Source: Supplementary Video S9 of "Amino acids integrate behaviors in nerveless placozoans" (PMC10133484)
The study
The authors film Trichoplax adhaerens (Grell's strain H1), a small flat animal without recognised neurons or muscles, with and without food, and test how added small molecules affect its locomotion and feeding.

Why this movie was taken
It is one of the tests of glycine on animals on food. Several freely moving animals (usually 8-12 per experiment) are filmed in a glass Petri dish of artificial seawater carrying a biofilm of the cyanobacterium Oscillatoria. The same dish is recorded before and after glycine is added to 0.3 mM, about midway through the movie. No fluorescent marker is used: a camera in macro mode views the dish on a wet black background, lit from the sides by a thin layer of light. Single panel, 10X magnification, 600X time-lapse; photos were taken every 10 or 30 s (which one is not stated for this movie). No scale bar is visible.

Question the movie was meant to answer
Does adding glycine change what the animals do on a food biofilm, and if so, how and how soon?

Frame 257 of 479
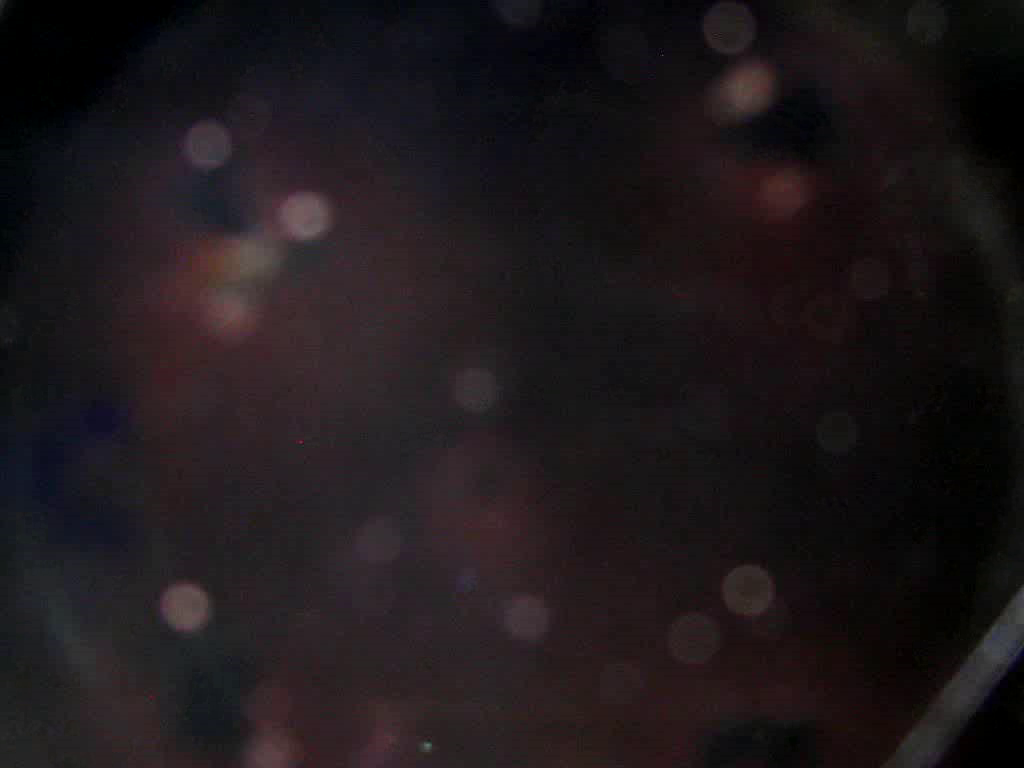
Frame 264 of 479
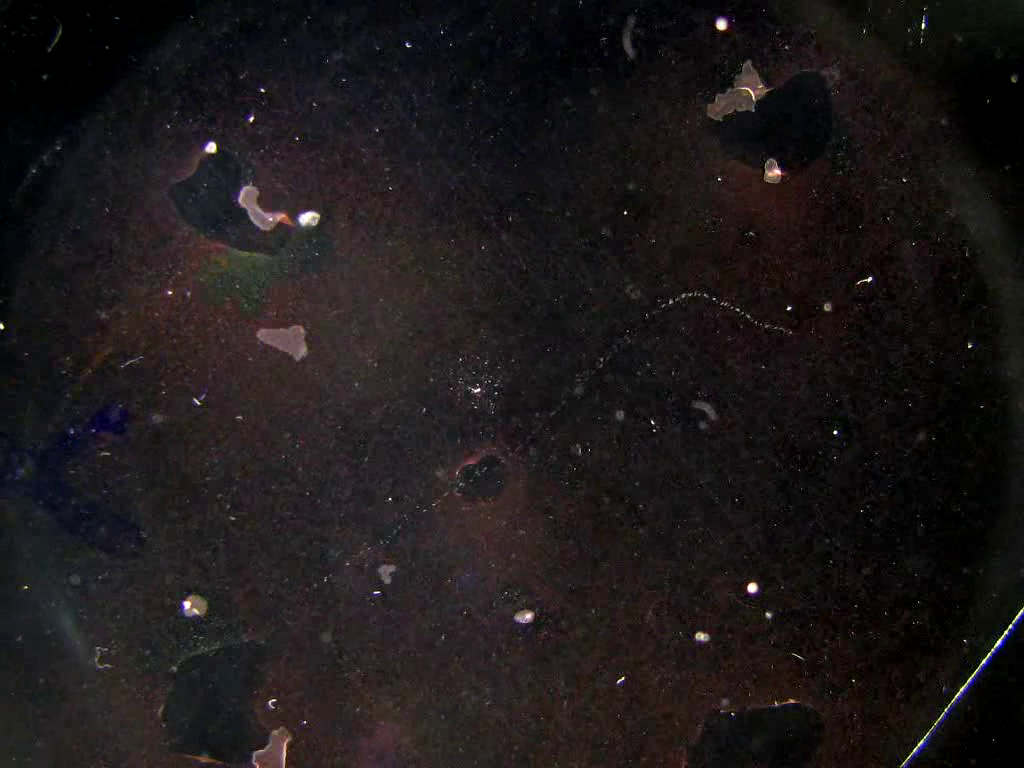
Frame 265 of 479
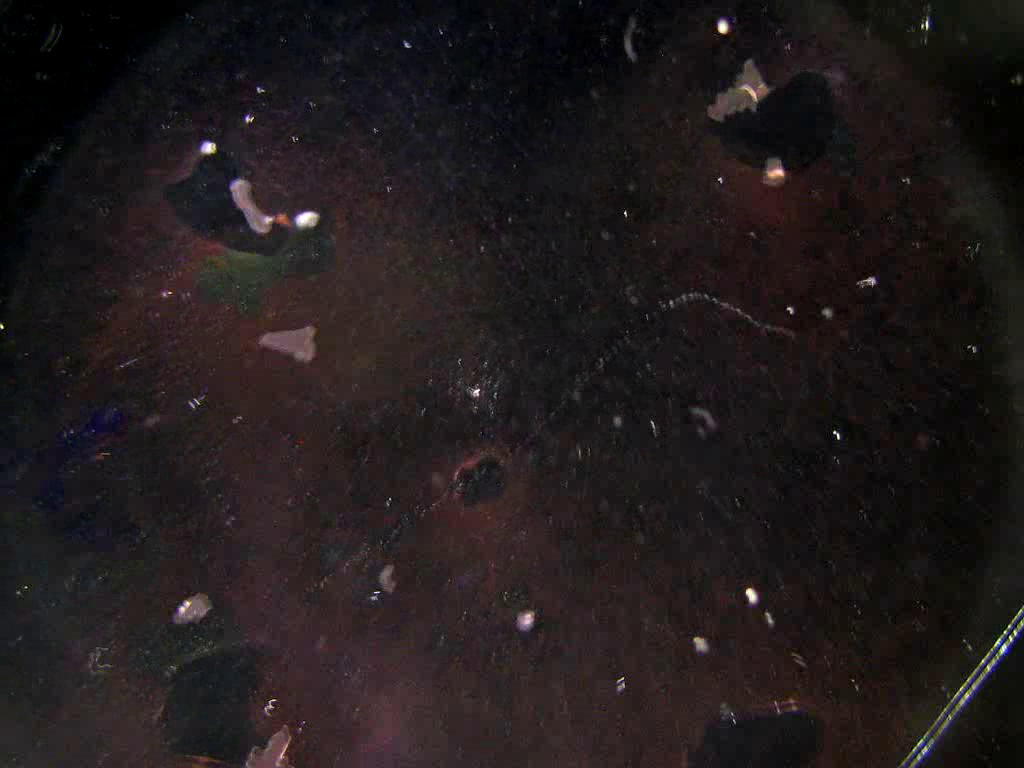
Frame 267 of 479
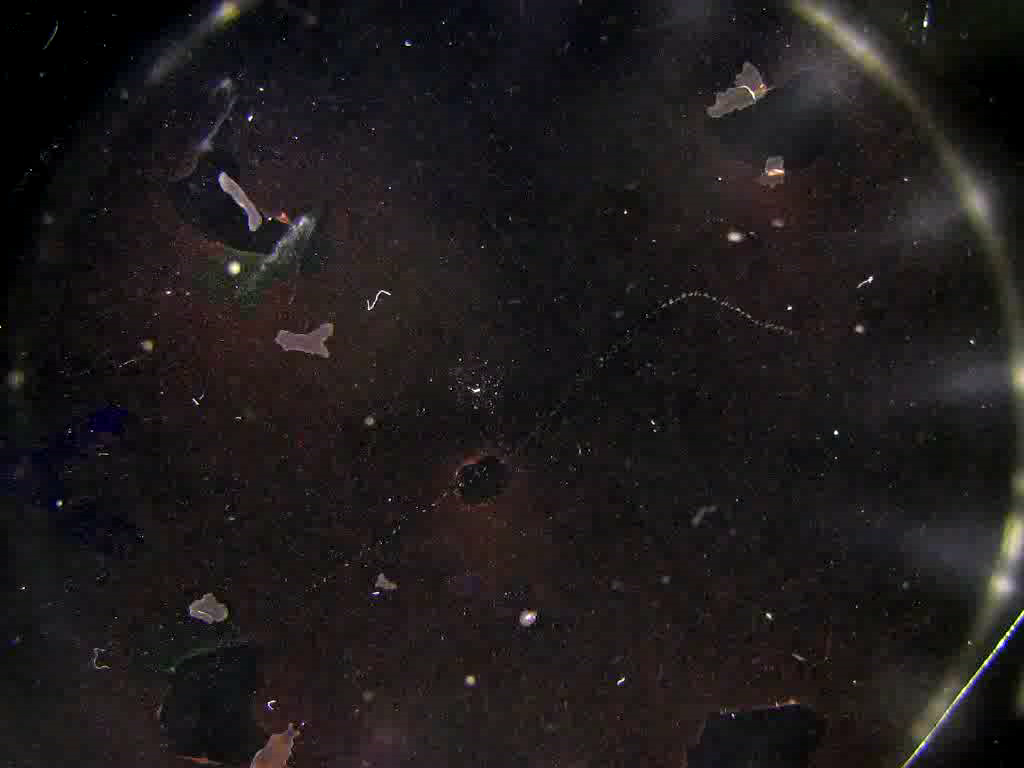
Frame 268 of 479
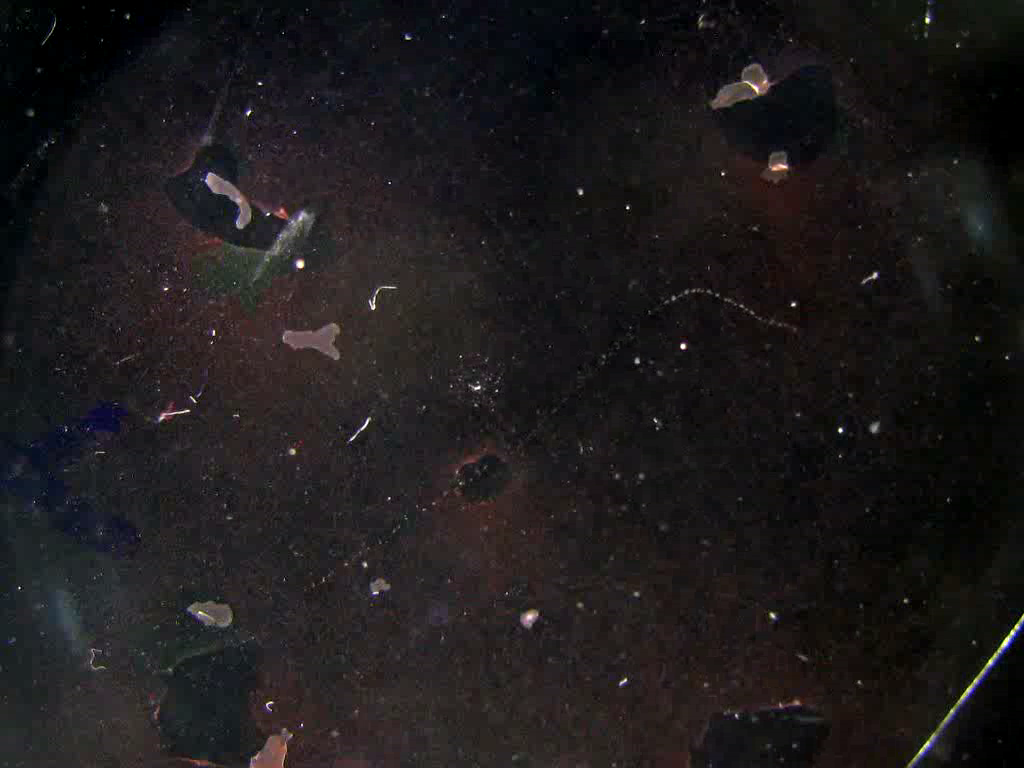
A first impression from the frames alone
Obvious pigment spills were noticed only after glycine; feeders may be abandoning undigested lysate. Seen: when the original pair separates, strongly coloured material spreads beyond its former outline and fades. A second coloured plume appears beside the lower-left gap around 274-301 as another strongly tinted animal feeds and then leaves. The baseline departure at the far gap near 187 shows no comparable plume in the sampled frames, because that animal had already paled. Inference: at baseline, animals may leave after lysate is absorbed or dispersed, whereas bouts in glycine may end, or the seal around the body may leak, before uptake is complete. This would be a feeding-efficiency effect separate from whether lysis occurs.

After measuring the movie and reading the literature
Orange food leaks before and after glycine
Orange pigment from digested cyanobacteria drifts out from under feeding Trichoplax once before glycine and, more strongly, at two places soon after it is poured in; whether glycine or the pouring enlarged the leaks is untested, and the film does not show animals abandoning undigested meals.

The test the claim most needs, a seawater-only addition to equally tinted feeders, is not available, and the other needed comparison, a strongly tinted animal leaving before glycine, was not found among the 3 baseline departures examined. What follows is one dish.

Trichoplax digests outside its body: it clamps its rim to the glass, lyses the microbes beneath and absorbs the contents. The first reader saw coloured material escape after glycine and proposed that animals abandon undigested food.

The two plumes are real. At the upper-left gap a coloured pair leaks from frames 251-252, still in place and shrinking. At the lower-left gap orange appears by 271 and peaks near 298 as the feeder moves away. There is also a faint streak from a far-gap feeder that stays.

They are not confined to glycine. Before addition a pair at the same upper-left site leaks at frames 52-70 and stays, about 2.4 times less than the first glycine plume before the focus jump and about nine times less than the second. Nor do they mark departure: 4 of 4 feeder leaks start before it. In glycine, 2 of 5 departures came with a plume; the other 3 animals or groups left pale and nearly clean, like 3 of 3 at baseline.

Addition also disturbed the dish: swept particles, lost focus, a bright ring and a lasting shift. One further streak has no animal beside it. I therefore favour ordinary escape of lysed pigment (about 85%), enlarged by handling (about 50%) more than by glycine (about 25%). The cause is untested. Evidence against me: the baseline pair was more tinted but leaked less; its leak began before it shrank; and glycine and handling coincide in time. In Video_12 sampled frames show no obvious contraction after addition. A lasting loss of feeding efficiency is unlikely, since leaks precede departure and later feeders leave cleared patches.

In the passages read, the source paper describes absorption followed by contraction, counts feeding cycles and does not mention leakage (Figures 1 and 6; Data_Sheet_3). Smith and colleagues saw phycoerythrin clouds that stayed under feeding Trichoplax in all but a few instances, and a later paper suggests a mucous ring confines digested material. What remains is a new case of a known leak: cyanobacterial food, whole-dish scale, two larger leaks after an addition. The one other movie able to test it showed none, on a paler film.

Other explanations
(a) Glycine directly provokes contraction or rim loosening and spills lysate: about 25%. For: both large leaks follow addition; less tint but more leak than baseline. Against: 1 baseline leak without glycine; 3 of 5 departures in glycine had no comparable plume, though those animals were pale; Video_12 shows no obvious contraction (sampled frames, no areas measured).
(b) Lasting loss of feeding efficiency, bouts ending before uptake, as first proposed: about 5%. Against: 4 of 4 leaks precede departure; later feeders in glycine (about 370-460, lower-right) leave pale and leave cleared dark patches. Uptake is not measurable here.
(c) Animals or cyanobacteria damaged by handling release pigment without a feeder: about 10% as the general cause. It suits the 1 streak with no adjacent animal, where a bead was replaced by a white smear at 267.
(d) Compression, white balance or focus: about 3%. Colour steps at 257 and 267 inflate later values, but plume 1 was visible before 257 and the plumes are local, directional and evolve over many frames.
(e) Other, such as local water flow carrying lysate away faster after addition: about 7%; not tested.

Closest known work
Nearest: PMC4558020 (Smith et al. 2015, opened by passages). Lysis under a paused Trichoplax releases a phycoerythrin cloud from Rhodomonas that stays within the animal's circumference 'in all but a few instances' and fades. Same: pigment cloud, fading, occasional escape without drug. Differs: cryptophyte food, confocal scale, no glycine or handling. Left as new: escape seen from a cyanobacterial film at whole-dish scale, with larger leaks at 2 sites after an addition, cause unknown.
PMC6737977 (opened by passages): a mucous ring may help confine digested material; no failure tested.
PMC8864292 (opened by passages): pinkish animals on cyanobacteria, possibly phycobilins; social feeding; no leakage in passages read.
PMC10133484 (source, opened): glycine suppresses feeding; no leakage in passages read.
PMC12855814 (not opened; abstract): lysozyme in extracellular digestion.

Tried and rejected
Whole-frame orange area: dominated by moving animals and colour steps; replaced by body-masked local measures. Lower-left body area as a contraction test: another animal crosses the box, so not used. Video_10 as a negative control: thin, pale biofilm, weak. A grey drifting patch at right, about 100-137, is not orange. 30 s per photo would make the movie about 4 h, like the axis of Figure 6A, but this is inference, so durations are in frames. Contraction as the sole trigger was tried and is not carried: it matches plume 1 but not the onset of the baseline leak. Not done: tracking every departure at full rate; body area in Video_12.

